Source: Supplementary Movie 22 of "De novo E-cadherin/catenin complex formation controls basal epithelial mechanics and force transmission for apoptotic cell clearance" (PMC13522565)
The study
The authors image live zebrafish embryos at blastula to gastrula stages, in which the outer surface epithelium takes up dying cells, and test the role of E-cadherin and its partner catenins.

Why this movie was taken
To follow Myosin II in epithelial cells with lowered E-cadherin; a companion movie shows control embryos. The host embryo is Tg(actb2:myl12.1-EGFP), which labels Myosin II regulatory light chain, injected at the 1-cell stage with E-cadherin morpholino. Apoptotic cells come from wild-type donors expressing Bax and the membrane marker Lyn-tdTomato, and were transplanted close to the epithelium. Left: Myosin II, epithelial cross-section plane. Middle: Myosin II, epithelial basal plane. Both use a colour scale that appears to run from purple (low) to yellow (high). Right: apoptotic Bax+ cells, greyscale. Dashed outlines appear in some frames; their meaning is not stated. Confocal stacks, 1 µm z-spacing, every 30–60 s; printed clock 00:00:00 to 01:18:22, read as h:min:s. Scale bar length not stated.

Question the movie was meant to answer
Where is Myosin II in these epithelial cells, and does its level or distribution change over time near apoptotic cells?

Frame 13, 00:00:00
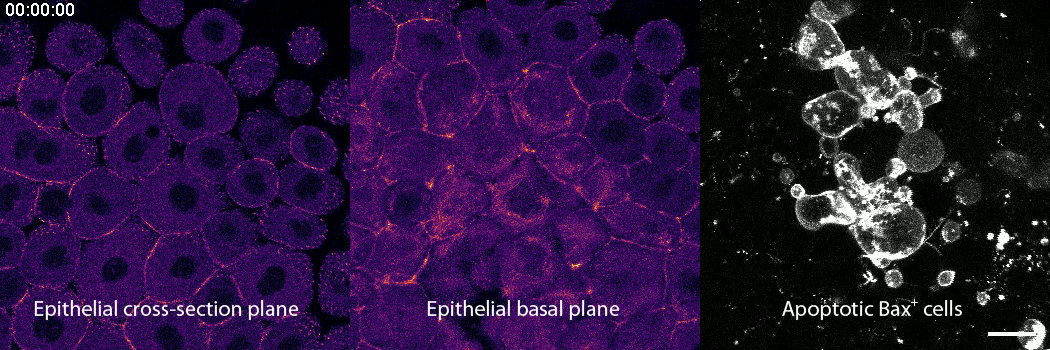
The surface epithelium (EVL) of this early zebrafish embryo is both a barrier sheet and, as known from earlier work, a phagocytic tissue: its cells extend actin-driven cups and arms that take up dying neighbours beneath them. Myosin II contracts actin at the junctions and in the basal cortex, while E-cadherin, through its catenins, links that network between cells. Lowering E-cadherin with a morpholino tests whether this link shapes where Myosin II sits and how it responds to apoptotic cells.

At the start, the epithelial cells hold Myosin II mainly at their cortex, with diffuse cytoplasmic signal and dark nuclei. In cross-section many cells look rounded, some separated by gaps and dotted with Myosin puncta. Weakened adhesion could produce this, but so could a plane cutting domed apical surfaces on a curved embryo. Basally, cells still meet along polygonal borders with brighter vertices, and several carry a mottled meshwork with partial rings, roughly over the transplanted cells. Whether the corpses induced this cannot be judged from one time point.

The Bax+ cells are in mixed states: large rounded bodies, crumpled membrane-rich masses and small fragments, consistent with ongoing apoptosis. None can yet be called engulfed.

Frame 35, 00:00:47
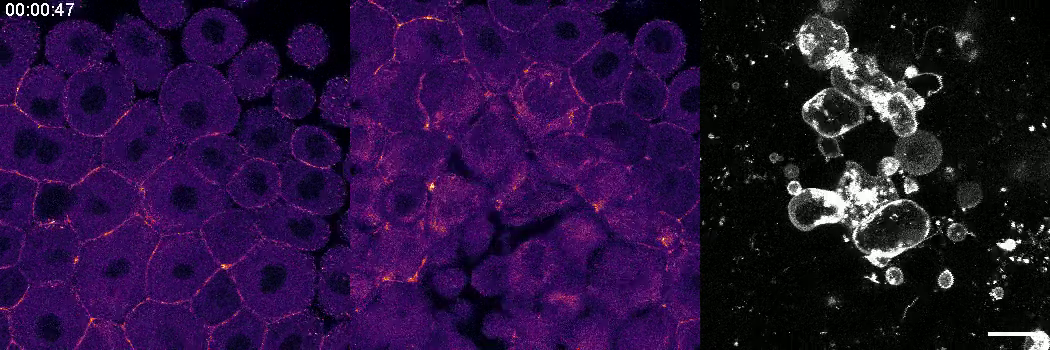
The epithelial cells have most likely not rearranged much in these 47 seconds. The tissue has probably shifted relative to the focal planes, so each view now samples slightly deeper. In cross-section, cells that looked rounded and separate now meet along straight, Myosin-lined borders with bright vertices. Basally, dark spaces and small rounded profiles, probably deep cells or interstitial fluid, replace part of the epithelium. This favours domed apical surfaces over lost adhesion as the cause of many earlier gaps, and shows that Myosin still lines shared junctions despite the morpholino.

Arrowheads briefly mark basal Myosin meshwork and partial rings in three cells. One ring persists, while the central one is no longer clear, but the focal shift prevents calling this Myosin disassembly.

The largest Bax+ body now appears as a smooth oval with a sharp membrane outline, and its neighbour bulges further sideways. Both fit ongoing apoptotic deformation, though a new optical section could contribute. No uptake is evident.

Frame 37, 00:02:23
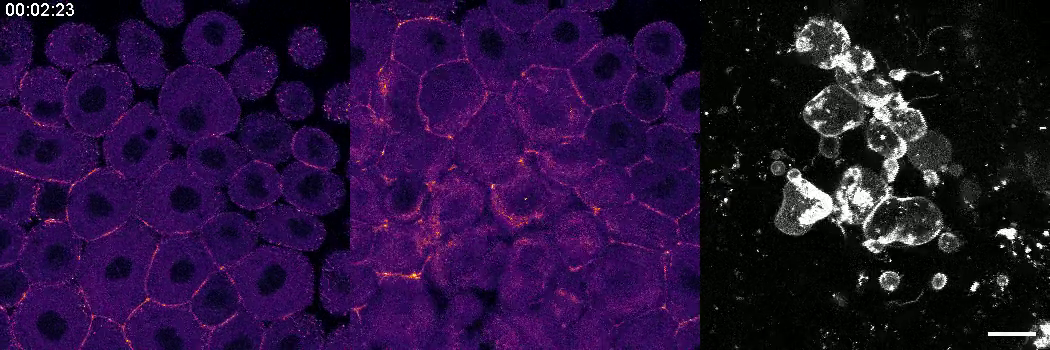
The dying cells keep changing shape, while the epithelial sheet mostly appears to return to a shallower optical section: cells in cross-section look rounder and more separated again, and the basal dark spaces largely fill with epithelial profiles. This reversal strengthens the domed-surface reading and argues against progressive loss of adhesion.

The Bax+ body beside the central mass bulges outward over successive frames, from bean-shaped to nearly triangular, while its membrane-rich side stays toward the mass. Its largest neighbour lengthens and becomes indented. Caspase-driven cortical contraction and blebbing probably contribute, but pushing by epithelial protrusions is possible. New rounded bodies could be blebs or bodies entering the plane.

Basally, a Myosin II crescent becomes clear around a rounded profile approximately over the central Bax+ mass, step by step over two time points. It lies in the same central cell that carried a marked partial ring at the start, so it is probably that basal cortex coming back into focus rather than new recruitment. A cortex lining a corpse-indented membrane is plausible. Uptake is not demonstrated.

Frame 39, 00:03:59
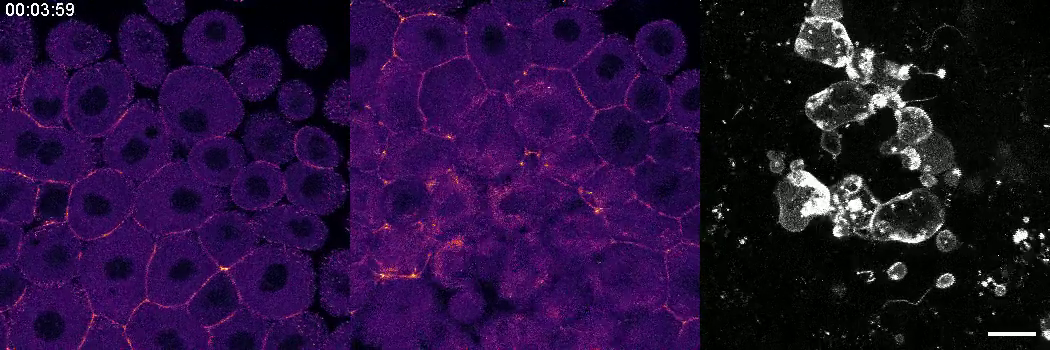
The dying cells keep reshaping quickly and, in part, reversibly. The largest Bax+ body stretches and becomes pinched along its flank, then rounds up into a teardrop within about a minute and a half. Such swings fit a contractile apoptotic cortex that bulges and recoils, although pushing by epithelial protrusions remains possible. The thin chain linking the upper cluster to the central mass parts, and a rounded body in that cluster is largely gone by the end. It may have moved out of plane, retracted or fragmented; engulfment cannot be inferred.

Basally, the Myosin II crescent near the central mass fades to diffuse patches, while a smooth lobe of that mass also disappears. The crescent may have bordered this lobe, but basal dark spaces widen and partly refill, so refocusing could have removed both. This weakens the idea of a stable Myosin cup. In cross-section the epithelial cells keep their neighbours, and one junctional vertex looks brighter in Myosin, perhaps from local tension.

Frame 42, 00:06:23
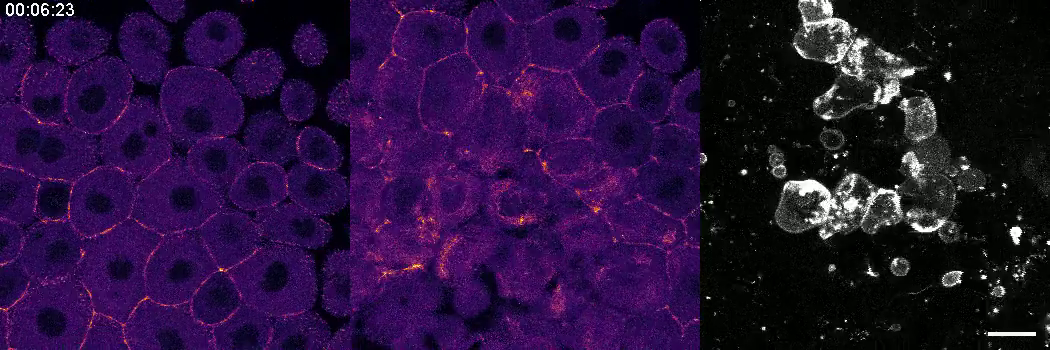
The dying cells are now partly breaking up. A small vesicle hanging from a Bax+ body in the upper group loses its connection and rounds up, as expected when a bleb is shed as an apoptotic body, while the parent recoils into a curved shape. The largest body draws out into a taper toward the central mass; in the latest frame a separate membrane-bounded profile occupies that taper and the rest looks rounder. It may have pinched in two, or another body may have entered the plane. Uptake still cannot be shown.

In the epithelium, basal Myosin II builds up as a diffuse patch roughly over the upper Bax+ cluster and persists through several frames, a better candidate for local recruitment than the earlier crescent. Near the central mass, a Myosin ring blurs, then returns brighter; a crescent nearby also returns, so the earlier fading was probably at least partly focal. Junctional Myosin in cross-section barely changes, so any response so far seems basal and local.

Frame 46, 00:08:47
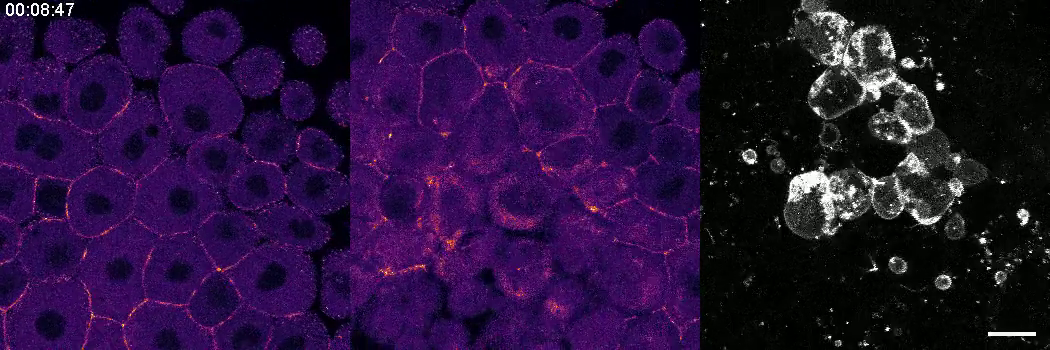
The dying cells now mostly round up rather than shed pieces. The bean-shaped Bax+ body in the upper group fills out over about 90 seconds, and its pointed neighbour loses its spike and recoils, as expected if cortical tension relaxes or a protrusion retracts. The leftmost body of the lower group keeps a membrane-rich cap while a smooth lobe swells opposite, like a large bleb. The oval profile in the former taper persists, so it is a discrete body, though its origin is still unknown. A new body next to the right-hand chain goes from faint to sharply outlined, so it probably entered the plane.

The basal Myosin II patch over the upper cluster fades, leaving mainly junctional lines. If it was recruitment, it was transient, although refocusing could contribute. The ring near the central mass widens, blurs and returns as a crescent. Another Myosin-lined rounded profile has no clear Bax+ partner in this plane, so some arcs may be ordinary cortex, perhaps of deep host cells. Junctional Myosin in cross-section persists, and no uptake is evident.

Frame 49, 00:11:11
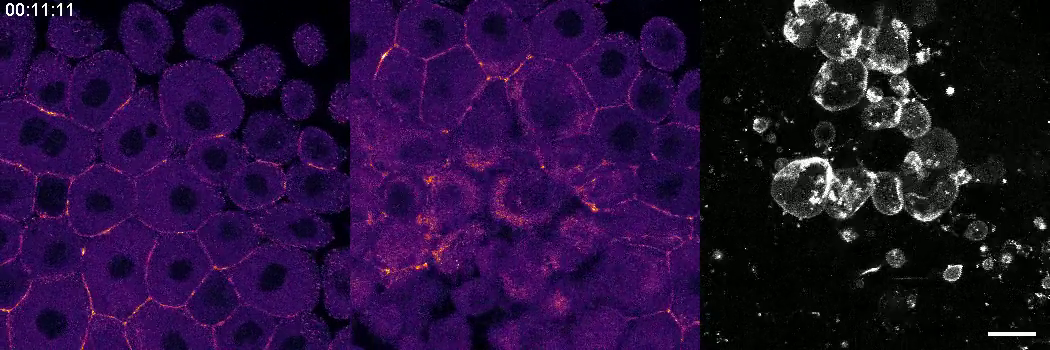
The dying cells are mainly redistributing membrane rather than breaking up. In the leftmost body of the lower group, the smooth lobe expands sideways while the membrane-rich cap shifts toward its neighbour and thins to a bright rim. Folded membrane probably unfolds as pressure fills a large bleb, although a change of optical section could add to this. Two smaller upper bodies come to share a flattened interface, and a thin membrane strand appears beside a nearby fragment. Isolated fragments farther away also carry tails or threads; these could be retraction fibres or signs of pulling, but no epithelial arm is visible to show it.

Basal Myosin II stays concentrated around the lower corpses: the brightest side of the central crescent shifts, and a ring becomes clearer approximately over the enlarging left body. Epithelial cortex indented by the corpse is plausible, but there is little matching enrichment over the upper cluster, so contact alone does not explain it. Junctional Myosin is essentially unchanged, and uptake remains unproven.

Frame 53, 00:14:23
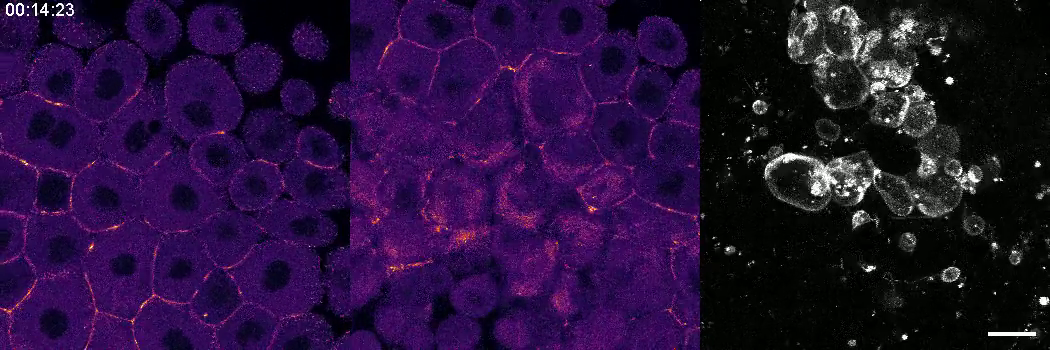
The epithelial cells keep Myosin II concentrated in their basal cortex around the lower corpses. For one time point, near 00:11:59, curved Myosin bands appear inside cells in the cross-section plane over this region, while the basal plane opens into dark space; both reverse 48 seconds later. The cells probably moved relative to focus, which makes at least some arcs look like the epithelium's own underside, perhaps domed over corpses, rather than deep-cell cortex as I suggested earlier. Afterwards, diffuse rings and crescents return around the lower corpses. The central crescent brightens at 00:13:35 but is back near its earlier level by 00:14:23, and junctional Myosin is nearly steady.

The dying cells continue to deform. The leftmost lower body lengthens into a smooth oval as the bright rim facing its neighbour breaks into clumps. The bean-shaped body becomes a slanted wedge, still joined to the membrane-rich mass at a bright point, which suggests tethering or pulling. Its right-hand neighbour loses an internal fold, rounds up, then partly flattens. A long, straight membrane thread runs from a small vesicle below toward this right-hand corpse; it is clearest from 00:11:59 to 00:13:35 and fainter near the vesicle at 00:14:23, but still present. It could be a retraction fibre or a tether between corpse and fragment. No corpse is demonstrably engulfed.

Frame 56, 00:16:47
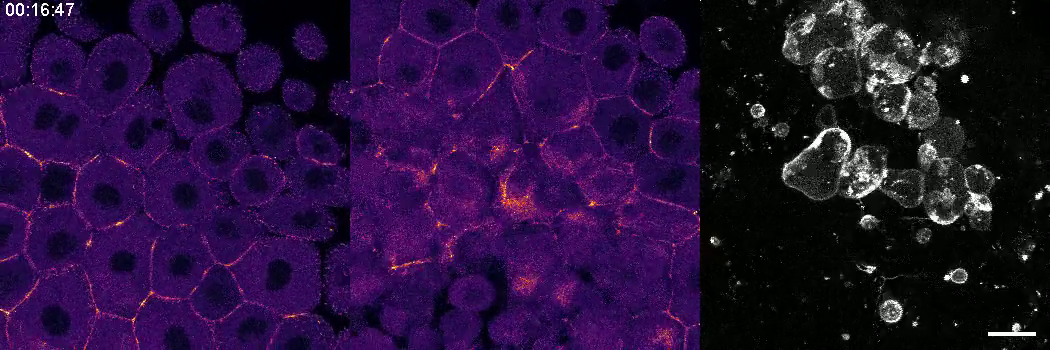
The epithelium now concentrates basal Myosin II into one local focus. The broad crescent near the central Bax+ mass narrows by 00:15:59, then becomes a dense, hooked arc, among the brightest basal signals so far. It lies roughly over the mass's lower edge, while the ring over the left body breaks into patches. Because junctional Myosin and the cross-section outlines barely change, a large refocus is less likely, so local recruitment around an indenting corpse is plausible despite lowered E-cadherin. Small focal shifts or a folded cortex remain possible.

The left body changes most: a bulge with a thick membrane rim first projects on its far side, then a lobe grows on the side nearest its neighbour while the flank between them caves in. This could be a bleb travelling around the cortex, as in the circus movements of fish blastula cells, or pushing by an unseen epithelial arm. The wedge-shaped body's point contact broadens into a flat interface, weakening my tethering suggestion. Uptake remains unproven.

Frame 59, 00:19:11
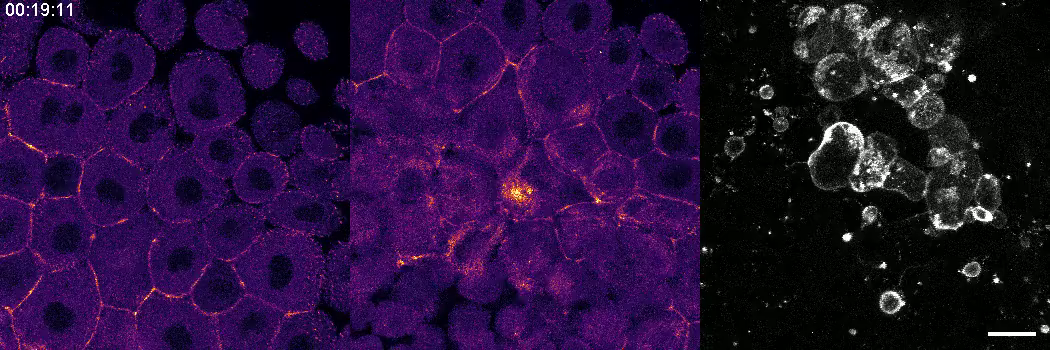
The epithelium gathers basal Myosin II into a compact, granular patch just under the lower edge of the central Bax+ mass. The hooked arc does not simply contract: it shrinks to a small spot as dark spaces open basally, returns as a short oblique band, then becomes a dense patch by 00:19:11 as those spaces fill. Some of the earlier change is probably refocusing, but over the last step the patch brightens about one and a half times on the display scale while typical basal signal is unchanged. An optical cut through the bottom of an actomyosin-rich cup, or real local contraction, could both produce it. Curved Myosin bands nearby suggest folded basal cortex. Junctional Myosin stays nearly steady. In cross-section, one large epithelial cell beside the lower corpses loses its dark nucleus between 00:18:23 and 00:19:11 while its neighbours keep theirs, which suggests nuclear envelope breakdown as it enters mitosis.

The left Bax+ body loses its far-side point, leaving a thin membrane thread from that flank, perhaps a retraction fibre or a tether. Its membrane-rich lobe stays in place, weakening my circus-movement suggestion. One upper body is abruptly squashed into a wedge by 00:19:11, showing continued deformation. Uptake remains unproven.

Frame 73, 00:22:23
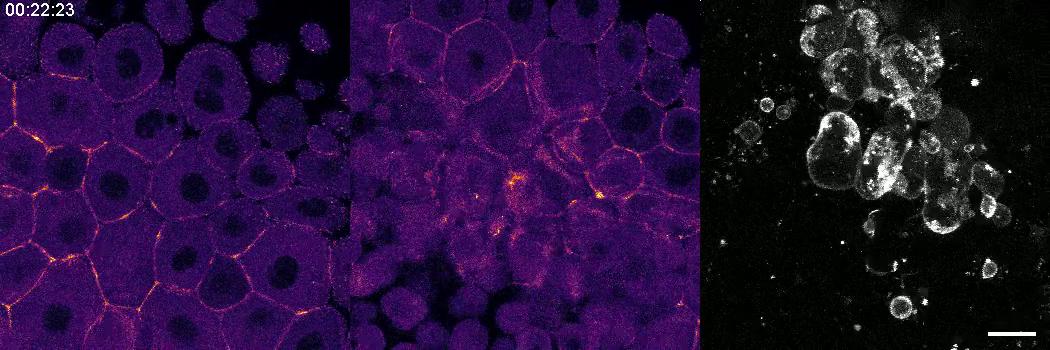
The epithelium keeps its basal Myosin II focus near the central Bax+ mass but does not sustain the dense patch. By 00:20:47 it loosens into a broad, fibrous patch, disperses further, then tightens to a small hooked spot near the mass's lower flank. Remodelling of a local actomyosin cap could explain this, but basal dark spaces widen and shift, so refocusing probably contributes. Arrowheads mark this patch and two basal bands beside epithelial borders. The bands partly persist, and concentric arcs sharpen in a smaller neighbouring cell, suggesting a folded or indented basal cortex. Junctional Myosin rises only slightly, and the cell that lost its nucleus still lacks one, consistent with continuing mitosis.

The squashed upper corpse rounds up, then its bright rim meets the central mass as that mass elongates toward it, narrowing the gap between clusters. The tapered body beside the mass becomes block-shaped, then is partly hidden or compressed. A round fragment below becomes a tailed spindle, then a crescent, consistent with pulling or flattening by an unseen protrusion. Uptake remains unproven.

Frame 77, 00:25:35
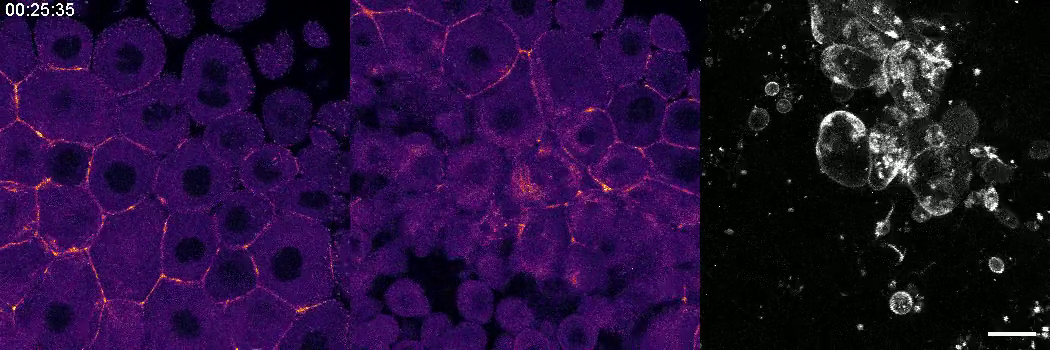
The dying cells now mostly relax and press together, and one fragment proves to be tied to its neighbours. At 00:23:11 a thin membrane thread joins the lower tip of the central Bax+ mass to the tailed fragment below; by 00:23:59 it is no longer visible, though the fragment keeps its tail. A membrane tether could therefore draw out such tails, weakening my earlier appeal to an unseen epithelial protrusion. The left body widens from bean to blunt oval and flattens against the central mass, keeping its membrane-rich cap, while the straight-sided body to the right rounds up, consistent with pressure and cortical recoil.

The epithelium's basal Myosin II focus opens from a hooked spot into a crescent, becomes patchy, then gathers into a fibrous patch near the central mass. Its recurrence favours a persistent contractile site, but basal dark spaces shift again, and a transient Myosin arc farther left has no clear corpse partner. Junctional Myosin barely changes, and uptake remains unproven.

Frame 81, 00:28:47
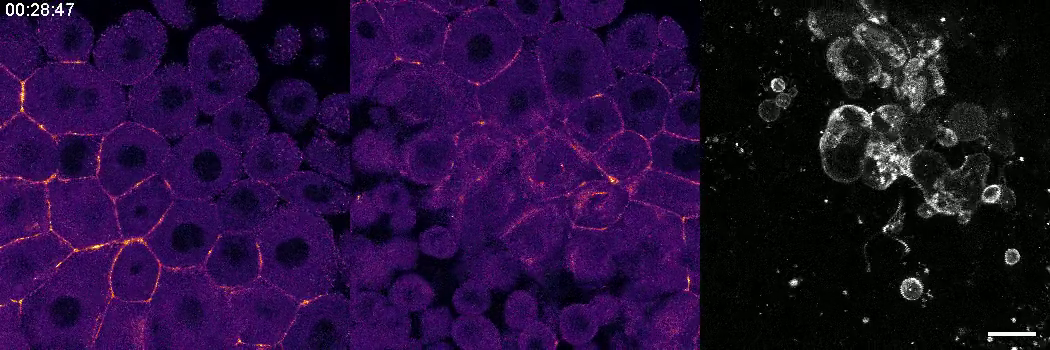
The epithelium's basal Myosin II focus flares and then disperses. The fibrous patch near the central Bax+ mass is densest at 00:26:23, is fading by 00:27:11 as a short band appears briefly below it, and is no longer distinct by 00:28:47. This suggests pulsatile actomyosin rather than a steadily closing cup, though basal cell outlines also change, so refocusing contributes. Concentric arcs and a bright straight border now stand out in neighbouring small cells.

In cross-section, the large epithelial cell that had lacked a nucleus since 00:19:11 completes division. It is undivided at 00:27:11, split by a Myosin-lined border at 00:27:59, and both daughters hold small nuclei by 00:28:47. Mitosis has thus taken about nine minutes, and furrowing proceeds despite lowered E-cadherin. The strongest junctional brightening surrounds the daughters, so much of it reflects division rather than a response to corpses.

The right-hand Bax+ body changes most among the dying cells: a smooth notch opens along its upper side from 00:27:59, splitting it into two lobes, while a small round body above it stands free. Cortical contraction, or an unlabelled cell pressing in, could cause this. The left body folds membrane inward, then indents. A thread again rises from the lower fragment toward the mass, supporting a tether. Uptake remains unproven.

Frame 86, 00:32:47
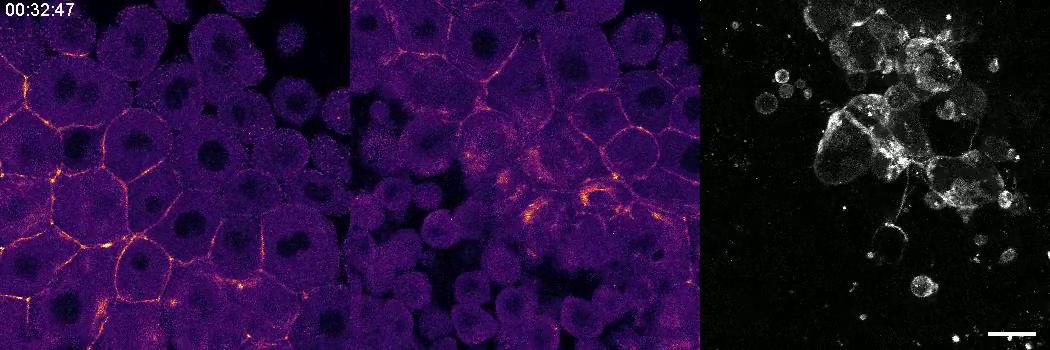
The epithelium builds basal Myosin II again, now at several sites. After a dim phase at 00:29:35, patches appear around the central Bax+ mass and strengthen. By 00:31:59 a dense hooked arc lies roughly over the right-hand corpse, and by 00:32:47 another focus brightens near the mass's lower flank. Basal dark spaces widen, so the plane probably shifted deeper, but this local rise while cross-section junctions hold steady or dim slightly favours recurring recruitment to the basal cortex, even with lowered E-cadherin.

The right-hand Bax+ body loses its notch: a strand spans it by 00:29:35, a straight upper edge follows, and the body then becomes blocky, leaving mainly a thin link to the central mass. A second thread rises from that edge. The lower thread now stays taut from the mass to a thin-walled, rounded profile, strengthening the tether interpretation. The left body tapers upward as a membrane-rich band tightens between it and the mass. Pulling fits, but no epithelial arm is visible and uptake remains unproven.

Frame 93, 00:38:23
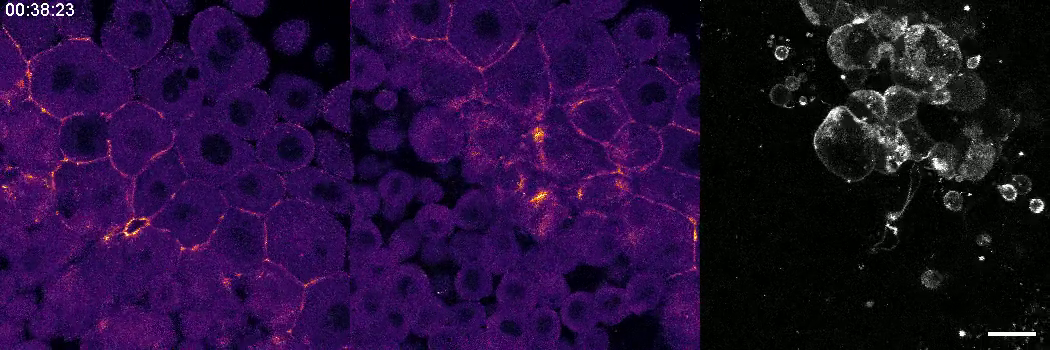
The right-hand corpse now fragments. By 00:34:23 a rounded lobe has swollen where its link meets it, then becomes a bright-capped body tied to the central Bax+ mass by a short strand; by 00:37:35 another lobe has rounded up and lies free below, consistent with blebs becoming apoptotic bodies. The left body loses its taper and rounds, suggesting relaxation. The lower thread resolves into two strands while its thin-walled end crumples, so the tether persists without visibly reeling anything in.

The epithelium's basal Myosin II arc over the right-hand corpse dims gradually while the capped body rounds up and is dispersed by 00:36:47, before the last lobe comes free. The overlap in time does not show whether the arc squeezed the corpse. The other focus lengthens, fades, and is followed by two compact foci at 00:38:23, near the central mass and just below it. This supports pulsing, although focus still shifts.

In cross-section, a dark slit opens by 00:34:23 at the new border between the two daughters of the recent division, where they meet their neighbours. It gains a Myosin-rich rim by 00:36:47 and is clearly open by 00:37:35. A gap left where the daughters have not yet sealed, perhaps favoured by weak adhesion, fits best; a tilted optical cut remains possible. Uptake remains unproven.

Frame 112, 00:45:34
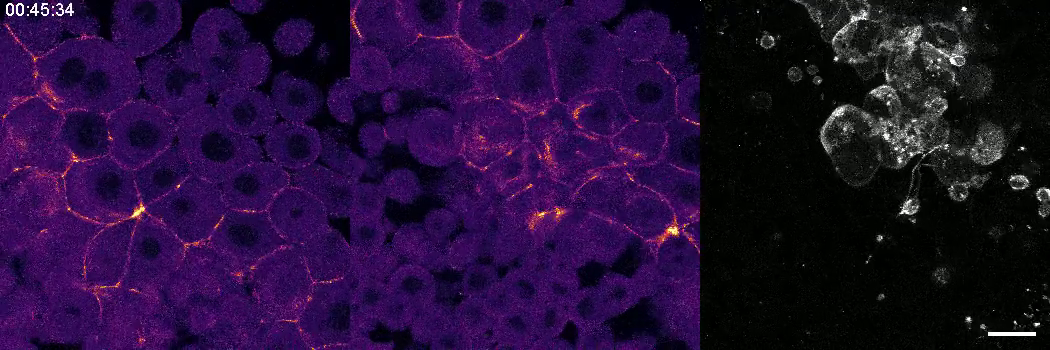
The epithelium appears to seal the gap at the recent division site. The Myosin-rimmed lumen, still open at 00:39:11, narrows by 00:39:59, becomes a dense focus where daughters and neighbours meet by 00:40:46, and holds there. Actomyosin constriction closing the new vertex fits, which would mean weakened adhesion has not abolished junctional contraction; a tilted optical cut remains possible.

Basally, the two compact foci near the corpses loosen into fibrous patches by 00:39:59, where arrowheads mark diffuse meshwork. The upper patch becomes an elongated band by 00:40:46 and fades. The lower one persists throughout and tightens again into a bright band below the mass by 00:45:34. The epithelium thus holds at least one basal site for minutes while changing its density. A bright basal vertex well to the side of the central mass appears abruptly at 00:43:58, so such foci also form away from the main corpses.

The tether's crumpled end compacts into a teardrop, but its distance from the central mass hardly changes; the two drift together, so nothing is visibly reeled in. Its thread branches toward the bright-capped body, whose cap disappears by 00:45:34, through rupture, swelling or loss of focus. The mass also spreads into the dark space beside it. Uptake remains unproven.

